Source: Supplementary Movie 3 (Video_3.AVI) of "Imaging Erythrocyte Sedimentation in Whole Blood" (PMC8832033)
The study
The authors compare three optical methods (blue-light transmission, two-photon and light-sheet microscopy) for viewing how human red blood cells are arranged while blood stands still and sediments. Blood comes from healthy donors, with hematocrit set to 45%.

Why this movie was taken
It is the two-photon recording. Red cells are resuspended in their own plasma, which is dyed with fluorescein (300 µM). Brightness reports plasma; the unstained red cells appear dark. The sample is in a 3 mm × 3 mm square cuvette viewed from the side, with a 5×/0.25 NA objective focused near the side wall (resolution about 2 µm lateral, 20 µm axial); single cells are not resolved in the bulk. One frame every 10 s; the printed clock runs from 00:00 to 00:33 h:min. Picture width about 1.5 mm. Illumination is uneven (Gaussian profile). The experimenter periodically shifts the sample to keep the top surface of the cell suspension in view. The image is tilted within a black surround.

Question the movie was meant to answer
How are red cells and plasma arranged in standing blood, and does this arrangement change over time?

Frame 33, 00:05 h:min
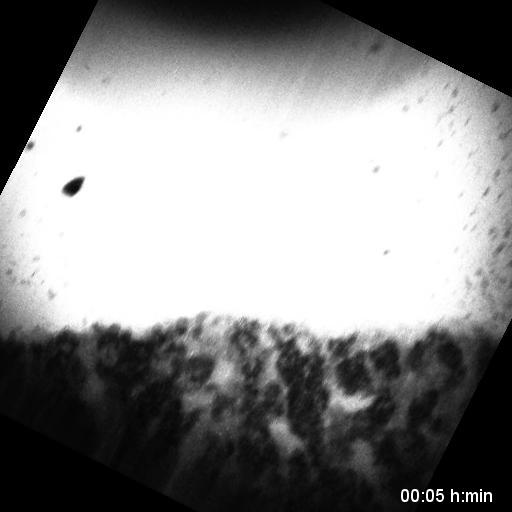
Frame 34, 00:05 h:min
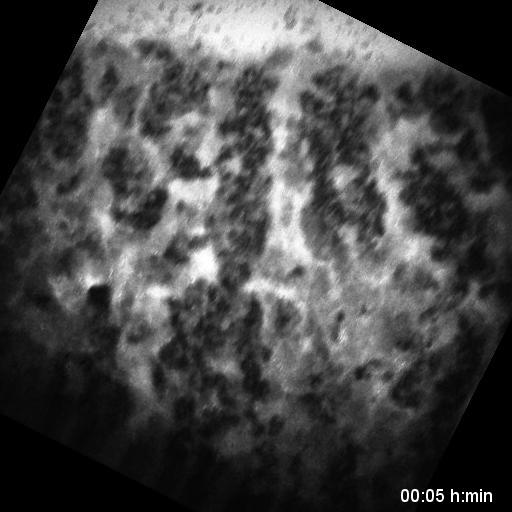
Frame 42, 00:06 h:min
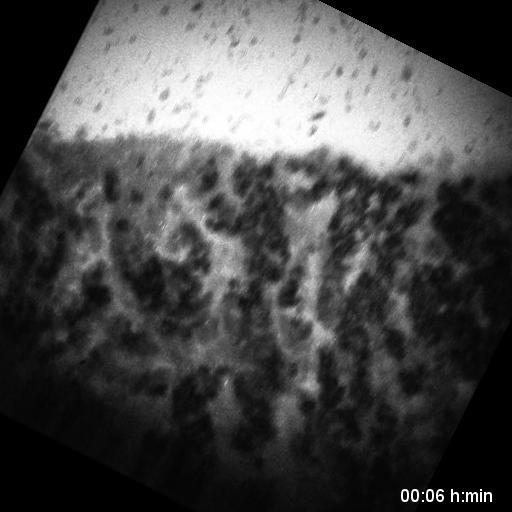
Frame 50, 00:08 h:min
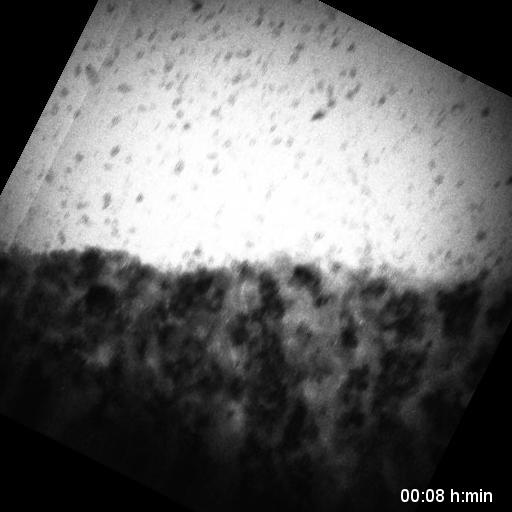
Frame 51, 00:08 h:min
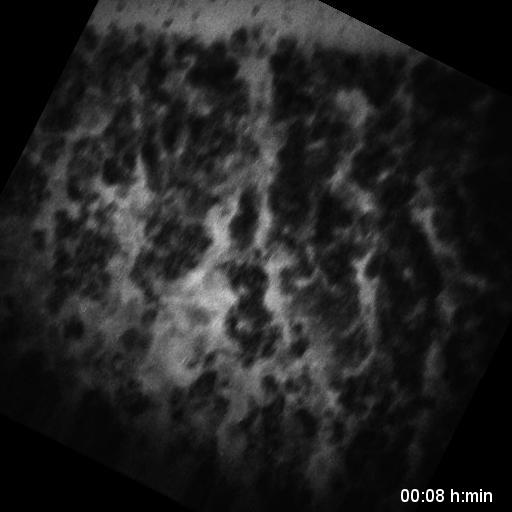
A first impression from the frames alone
Deep clumps outrun the front before the front itself reaches top speed. Seen in the earlier tracking: deeper clumps sink up to about twice as fast as the front between about 00:03 and 00:06, while plasma gaps open beneath the top. The front peaks only near 00:08. Inference: failure begins below and spreads upward, so the upper network is pulled apart in tension. Channels might therefore be a result of collapse from below as much as its cause. In other gels, fast collapse is often attributed to channels opening first, so the order here matters.

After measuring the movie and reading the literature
Deep blood clumps briefly outpace the settling surface
In one recording of settling blood, patches of clumped red cells below the surface sank up to about twice as fast as the surface for a few minutes, but fast, slow and stationary patches lay side by side and changed place, so the movie does not show that the clumped blood was pulled apart from below.

Two limits come first. This is one recording of one plane close to a side wall, and no other movie can repeat the test. Flow in the bulk, a return flow and changes in cell density could not be measured, so the cause stays untested.

What is seen: clumps of red cells about 0.4-0.6 mm below the surface did at times sink faster than those just under it. In frames 24-47 the deep layer was faster in 21 of 21 measurable frames, but by more than a fifth in only 14, and about twice as fast in one; the gradient is statistically clear in 10 of 23 frames and reversed in one. The clearest stretch is frames 34-39, where 75 of 111 column measurements exceed 1.2, against 22 of 259 in frames 51-63. Known shifts and stretches were recovered correctly. The surface did peak late, at about 4.7 µm/s near 00:08.

Upward-spreading failure is not shown. In the central columns the speed-up reached successively deeper bands at frames 14, 14, 16, 17 and 17; the flanks show no order at all, so upward spread appears in 0 of 3 column groups. Two results favour the first reader: deep flank clumps outran the upper layer as early as frame 5, and vertical stretching in frames 34-38 is real. The column beneath the view was never imaged, so a deeper start cannot be excluded.

Depth is also not the whole pattern. In frames 4-15 the deep flanks were moving at about 12-27 px/frame while the deep centre was nearly still or slightly rising; later the fast zone lay centre-right. I read this as shifting internal motion in freshly mixed, weakly set blood near the glass, at about 50%. The cuvette was inverted before imaging, which is a possible but unproven source. Against this reading, side-to-side variation was already low in frames 18-21 and 44-49, no complete circulation was seen, and stretching in frames 34-39 is not balanced by sideways convergence. Out-of-plane flow or genuine loosening of the network is needed there.

The paper does not report these speeds. Its two pictures of this experiment are stills at 30 minutes, and it says sudden velocity changes occur only in channels. The nearest paper opened, PMC8067274, describes delayed collapse with channels in blood from front curves. What remains is a local speed map showing uneven motion before the network settles as one body. A through-depth recording with repeats, with and without prior inversion, would separate currents from collapse.

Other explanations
1. Collapse from below, spreading upward, with tension: about 15%. For: vertical extension in the plane in frames 34-38; gaps below the skin in 22-28; the flanks show deep faster than upper from frame 5 on, which counts against my reading of order. Against: in the centre the sustained speed-up (>=9 px/frame for 3 frames) came at frames 14, 14, 16, 17, 17 for successively deeper bands, so 5 of 5 resolved bands are in top-down or simultaneous order; left and right show no order (all bands from frame 1, or frames 3-4). So upward spread was seen in 0 of 3 column groups. The column below the view is untested.
2. Channel-first delayed collapse: about 20%. For: bright plasma seams are visible in frames 1-12, before the central extension; Video 1 openings reach 2-3% of area by 10-11 min, just before or as the clear layer grows (11-16 min). Against: weak order; in Video 1 brightness also rises first at depth (5-6 min), which could favour rival 1 or be uneven light; does not explain side-by-side speeds.
3. Wall slip or thin wall layer alone: about 12%. Neither shown nor excluded, only one wall-adjacent plane.
4. Tracking, drift, gain or dust artefact for the whole effect: about 3%; dust does spoil the left edge.

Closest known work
PMC8067274 (opened), nearest: blood as a gel with delayed collapse, slow settling until channels form after a few minutes, maximum speed set by channels. Same: delayed acceleration. Differs: front curves only, no internal speeds. PMC8832033 (source, opened): same movie; network and channels, no internal speeds. PMC4457804 (opened): sigmoid front curve with early acceleration; no evidence for or against network collapse; no internal velocity map in the passages read. Pribush 2010 parts 1 and 2 (channeling; global collapse) are cited there but were not opened. What is left as new is the local speed map in 45% hematocrit blood: side-by-side fast and slow regions before about 00:08. Six open-access abstract searches found no such map, a narrow search.

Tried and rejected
The first tracker returned nothing; the a check front finder failed after repositioning, replaced by a check. Brightness contrast could not test dilution, because of uneven light, gain change and saturation. Video 1 spot motion follows plasma, not cells. Dropped: my earlier claims that speed-up generally goes from top to bottom (true only in the centre) and that lateral variation fell abruptly (it was already low in frames 18-21 and 44-49). Near-front values in frames 23-24 and 40-41 are noisy; 31-32 have no ratio because too little depth is in view.

